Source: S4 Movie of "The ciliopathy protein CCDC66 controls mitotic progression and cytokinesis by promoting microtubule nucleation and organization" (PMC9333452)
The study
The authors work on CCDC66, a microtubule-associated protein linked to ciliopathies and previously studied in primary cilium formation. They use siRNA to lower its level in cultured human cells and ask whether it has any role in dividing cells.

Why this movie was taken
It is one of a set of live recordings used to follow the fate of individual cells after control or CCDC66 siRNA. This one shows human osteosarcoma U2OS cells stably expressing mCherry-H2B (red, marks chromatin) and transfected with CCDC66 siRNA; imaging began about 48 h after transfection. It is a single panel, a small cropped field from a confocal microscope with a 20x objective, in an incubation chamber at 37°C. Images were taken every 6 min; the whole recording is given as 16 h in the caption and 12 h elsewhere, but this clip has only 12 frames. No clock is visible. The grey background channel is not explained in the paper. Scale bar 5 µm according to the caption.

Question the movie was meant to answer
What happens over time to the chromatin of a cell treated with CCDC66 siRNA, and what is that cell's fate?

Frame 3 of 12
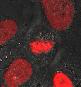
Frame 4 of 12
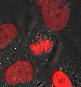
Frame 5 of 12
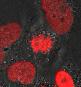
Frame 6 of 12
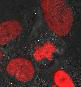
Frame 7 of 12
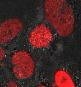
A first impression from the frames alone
Final separation runs roughly along the length of the early band, so the spindle probably turned a long way. Seen: the frame 3 band runs from side to side; the mass is slanted in frames 6, 8 and 9; the two sets in frame 10 lie side by side, with the more compact set elongated across that separation axis. Known: sisters separate perpendicular to the metaphase plate. Inference: the frame 3 band predicts poles above and below it, so the functional spindle axis changed by something near a right angle before anaphase, or the spindle was rebuilt on a new axis. This would unite tilting, the face-on look in frame 7 and late division, and suggests a spindle orientation or astral microtubule problem distinct from failed congression.

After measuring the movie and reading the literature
Chromosome band turns before a CCDC66-depleted cell divides
In one cell with reduced CCDC66, the two daughter chromosome sets came apart about 75 degrees away from the direction predicted by the first chromosome band, but only about 40 degrees of that turn was visible before the sets separated, and whether loss of CCDC66 caused it was not tested.

Two tests that the interpretation needs could not be run: tracking the spindle poles, which are unlabelled, and comparison with measurable control and rescue cells. What follows is one cell's geometry, not a demonstrated effect of CCDC66 loss.

Sister chromosome sets normally move apart at right angles to the metaphase plate. The first reader noticed that this cell seems to break that rule if its early band is taken as the plate. The pixels agree. The frame 3 band lies at 4.5° and the daughters in frame 10 lie along 169°, about 75° from the predicted direction. The steady lower-right nucleus argues against field rotation, and the method recovers known rotations.

The inference that the spindle made this whole turn before anaphase goes too far. The band reached only 47° and 43° in frames 8 and 9, about 40° of turn, with a step back in frame 5. The other 36° or so falls between frames 9 and 10, when separation occurred. The daughters then turned a further 29° and 17°, so movement during or after separation can supply the remainder. This is the refuting condition the first reader named, and it is partly met. Frame 7 is nearly round, as a face-on plate would be, but disorganised chromosomes would look similar. A rebuilt spindle, or anaphase seen end-on, is not excluded.

Plates turned by about 40° or more in three of four other siRNA movies, one chosen cell each: S7, about 115°; S5, about 113°, with weak elongation part of the way; S8, about 50°, then back-steps. None is shown to repeat the mismatch with division. S9 speaks against it: about 25° of turn, then separation across its plate. The control's plate could not be measured; its daughters stayed at about 90-110° without steady rotation. These movies were chosen by the authors to illustrate phenotypes, so the count is no rate.

The paper prints this cell in Fig 3A, where the change of axis can be seen, uncommented. It labels frame 7 as anaphase onset, although the omitted frames 8 and 9 still show one mass. It measures tilt and astral microtubule loss in fixed cells, and a response letter mentions unmeasured instability of spindle position and orientation in live imaging. Spindle rotation after depletion is known: the nearest paper opened, on BAG3, reports it in many depleted and some control HeLa cells; TYRO3 is similar.

My conclusion is that the observation is real in one cell, the interpretation is partly supported, and the cause is untested. It is an unquantified case of a known kind, of low interest until rotation is counted in control and depleted recordings.

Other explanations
1) Spindle lost and rebuilt on a new axis (about 15%). For: frames 5 and 7 are broad; nonpersistent plates occur in S7. Against: frames 3, 4 and 6 are elongated at nearby angles. Not separable without poles.
2) Anaphase began at frame 7, seen end-on, and the daughters swung into the image plane by frame 10 (about 20%). For: Fig 3A labels this frame (30 min) 'AO'; the frame 8 cross-profile has a shallow dip (190-160-173, peaks about 5 px apart), frame 9 is flat-topped; the sets differ in brightness in frame 10. Against: frames 8 and 9 are single masses, half-maximum width 13 and 15 px against 11 in frame 3, barely growing over 12 min.
3) The frame 3 band is a transient prometaphase shape, not a plate (overlaps with 1; about 20%). For: only one frame after envelope breakdown, frame 5 less elongated, frame 6 notched. Against: length/width of 2.3 is the best in the clip. If true, the right-angle prediction is weak.
4) Wrong pairing or field rotation (under 5%). Against: Fig 3A shows the same pair at 48 min, and the lower-right nucleus is steady.

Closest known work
Nearest opened: PMC4619738 (BAG3-HSPB8, passages). HeLa cells after depletion show spindles rotating in z and moving widely in xy, with mitotic delay; about 52.8% of depleted against about 20% of control. Same behaviour, poles tracked at about 1.5 min; differs in protein and proposed cause (actin, retraction fibres).
PMC6599018 (TYRO3/GAK, opened by passages): plate angle changes above 10° per frame and focal-plane changes scored as oscillation in HeLa H2B cells; GAK depletion impairs astral microtubules. Same readout; differs in protein and cell type.
PMC9333452 (source, opened in part): same cell; tilt, astral loss and, in a letter, unstable orientation; no in-plane rotation measurement found.
PMC5603589 (Palladin, abstract only): a microtubule-associated protein that stabilises astral microtubules; loss misorients spindles and prolongs metaphase. Differs in protein; rotation not checked.
Left as new: only in-plane angle values for one CCDC66-siRNA cell captioned normal, plus one turning cell in each of three other movies.

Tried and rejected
Field rotation (neighbour shifts). Threshold artefact in the axis (36 settings per frame). Measurement bias (known rotations recovered). Cell outline from the grey channel: too noisy before frame 10 to give a cell long axis. Automatic plate axis in control S3: axes of 26, 69, 40 and 95° in frames 2-5, judged unreliable because transmitted light and saturation dominate the red channel, so the control does not test plate turning. S8 division-axis mismatch was not measured. S1, S2 and S6 were not opened (five-movie limit).

